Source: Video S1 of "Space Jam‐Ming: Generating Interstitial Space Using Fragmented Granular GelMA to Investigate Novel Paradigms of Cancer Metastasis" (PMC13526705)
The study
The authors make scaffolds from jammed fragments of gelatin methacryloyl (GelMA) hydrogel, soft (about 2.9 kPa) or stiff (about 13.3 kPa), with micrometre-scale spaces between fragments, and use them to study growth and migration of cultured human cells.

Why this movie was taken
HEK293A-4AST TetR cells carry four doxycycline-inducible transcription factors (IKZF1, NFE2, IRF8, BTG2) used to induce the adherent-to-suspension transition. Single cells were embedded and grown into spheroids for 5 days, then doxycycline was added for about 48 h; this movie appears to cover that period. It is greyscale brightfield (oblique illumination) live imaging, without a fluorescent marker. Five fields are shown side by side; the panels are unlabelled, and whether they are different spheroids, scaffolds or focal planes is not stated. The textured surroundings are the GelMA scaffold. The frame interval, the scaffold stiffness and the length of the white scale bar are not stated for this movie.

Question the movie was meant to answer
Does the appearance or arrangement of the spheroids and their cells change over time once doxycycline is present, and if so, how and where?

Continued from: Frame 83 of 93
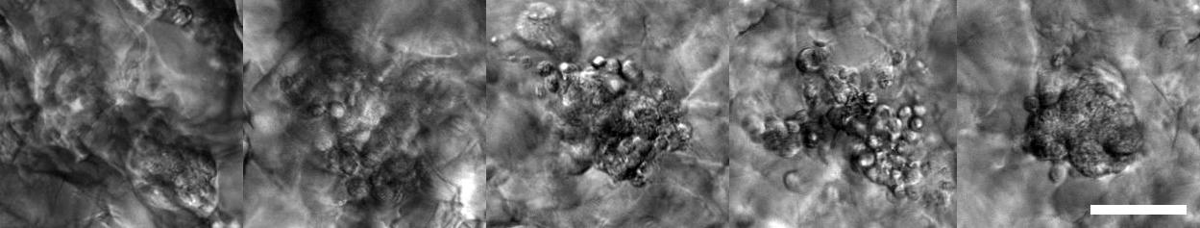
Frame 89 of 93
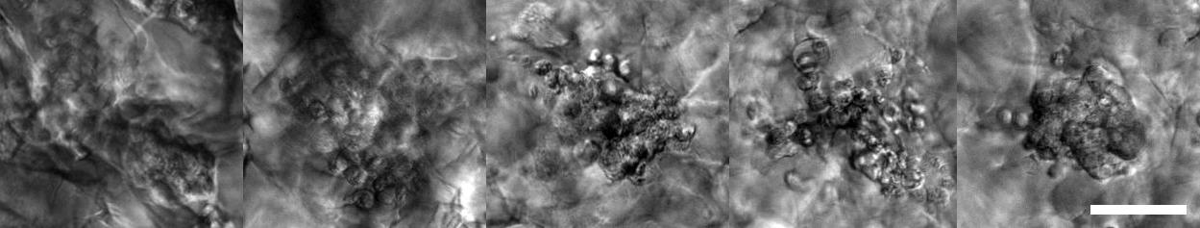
More cells are coming away from the most cohesive spheroid. At the fifth spheroid's left edge, a round cell stands out early, two appear there midway, and then the pair extends outward with the outer cell clear of the rim. They draw back against the edge one step later and move out again by the end. This reversal suggests weakly tethered cells jostling in a gap rather than crawling away, so permanent detachment of this pair is unproven.

The fourth cluster's separate cell below the left chain stays in place, crescent-shaped in outline, so shed cells can lodge nearby. Atop the upper column, a thin-rimmed body swells about 1.4-fold in diameter, so its volume more than doubles, while a compact refractile body sits inside it. Steady inflation around a condensed remnant fits a cell taking up water, or a vacuole, better than defocus. Many smooth spheres in the right-hand raft turn granular; defocus, blebbing or cell damage could contribute.

The third's left body fades as its right flank becomes coarser and fewer bright spheres line its upper margin. No exit is visible, so focus or internal rearrangement is likelier than dispersal.

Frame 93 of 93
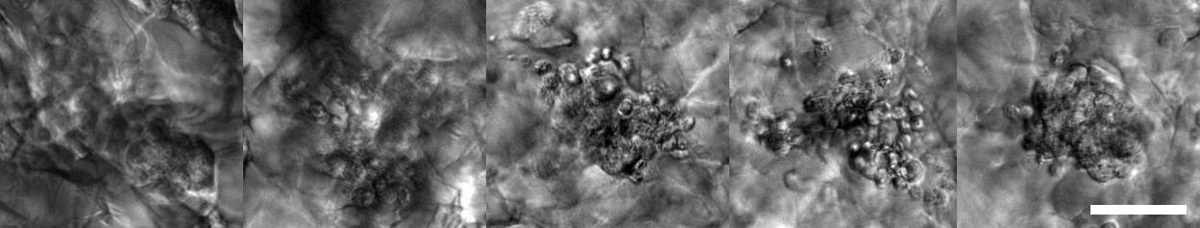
The fourth cluster ends by losing its thin-rimmed upper body, while its cells stay loosely heaped. The body stays round for two steps, but in the second its refractile inner body is gone and a similar compact sphere sits just outside its rim; the rim then thins to an arc and disappears, leaving that sphere and a small granular clump. Nearby cells remain visible, so rupture of a swollen cell or fluid-filled vesicle is likelier than a general focus shift. The column beneath it also vanishes, and rounded, then elongated, cells appear against the heap's upper left, perhaps having dropped back. The right-hand raft becomes smooth spheres again, so damage is unlikely to explain most of its earlier granularity.

The fifth spheroid's outer pair stays beside the rim, its outer cell turning granular at the end; its lobes blur into a cobbled mass. In the third, the large smooth sphere beneath the perched cells keeps its place within the upper body, and another cell rounds up on the right shoulder in the last frame.

Over the movie, the third, fourth and fifth spheroids, and probably the first, moved from cohesion towards rounded, loosely joined cells, with limited local shedding, most extensive in the fourth. This fits induced loss of matrix adhesion under confinement, but without an untreated control it cannot be credited to doxycycline alone.

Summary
HEK293A spheroids are held together by cell-cell junctions and cortical tension, and may also grip gelatin through integrins. Doxycycline switches on four factors that, in earlier work, suppress integrin and matrix genes through YAP-TEAD while sparing cell-cell contacts (PMC10061822). Times below assume that 93 frames span 48 h; the stage shifts slightly every 24 frames (from frames 6, 30, 54 and 78), a rhythm that would be daily if frames were hourly, so the hours are provisional.

For about the first 5 h (frames 1–11), cells rearranged while the spheroids stayed cohesive, although the fourth was already lobed with rounded cells. By about 11–12 h (frame 23), rounded cells collared the third spheroid and a file of cells led out of the fourth. A pair stood clear of the fourth by about 13–14 h (frames 26–28), drew back, and rounded cells lay separate again by about 18–20 h (frames 36–39). Between about 22 and 25 h (frames 44–49) the third's right flank resolved into spheres that stayed bunched, and a small corner cell came free near 28 h (frames 53–55). The fifth's rim first broke at about 21–22 h (frames 42–44) and was knobbly by 28 h (frame 55); it released a cell at about 30–32 h (frames 58–62) and became lobed. Loosening was therefore widespread, but dispersal was limited: cells lingered, regrouped or lodged nearby, probably restrained by residual adhesion and gel.

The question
The movie answers this partly. Appearance and arrangement clearly change: in the third, fourth and fifth fields, compact spheroids become grape-like or lobed (compare frames 1, 23, 44, 65 and 93). Rounding begins mostly at margins and later involves the body. Separation is most extensive around the fourth cluster (frames 26–28, 36–44), with single cells leaving the third (frames 53–55) and fifth (frames 58–62, and lodged below its rim from frame 66). The first mass, smooth at frames 11–23, is cobbled by frame 30 and coarser still after about frame 55, so it probably loosens too; the second probably does, but gel texture and focus obscure both. Without an untreated spheroid or reporter, the movie cannot show that doxycycline caused these changes, that cells survived, or that they migrated rather than drifted.

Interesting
1. Rounded cells stay bunched, shuttle back or regroup: the third's flank remains attached (frames 49–93), the fourth's outer pair draws back (frames 28–31), and a fourth-field cell joins an outlying body (frame 60). This fits factors that lower matrix adhesion but spare cell-cell contact; in other tumour spheroids integrin-fibronectin bonds add cohesion (PMC3184095), so their loss could decompact a spheroid that cadherins still hold. Gel may also trap cells. Behaviour moderately sure, cause unsure. Test with cadherin and fibronectin imaging, cadherin blockade and wider gaps.

2. Loosening is staggered: the fourth and third precede the fifth's first rim change by about 20 frames, or 10 h if the movie spans 48 h. Compact packing, scaffold contact or unequal factor expression could delay it. Order fairly sure within these fields; the fourth began looser. Test with a co-expressed reporter in spheroids matched for size and shape, with and without doxycycline.

3. Thin-walled bodies swell and vanish in the fourth: one is replaced by rounded cells (frames 30–34); another more than doubles its volume around a compact body, then disappears as a compact sphere is left outside it (frames 83–93). They may be draining fluid spaces or dying, swollen cells. Swelling and disappearance fairly sure, identity unsure. Test with confocal membrane imaging, fluid-phase dextran and viability dyes.

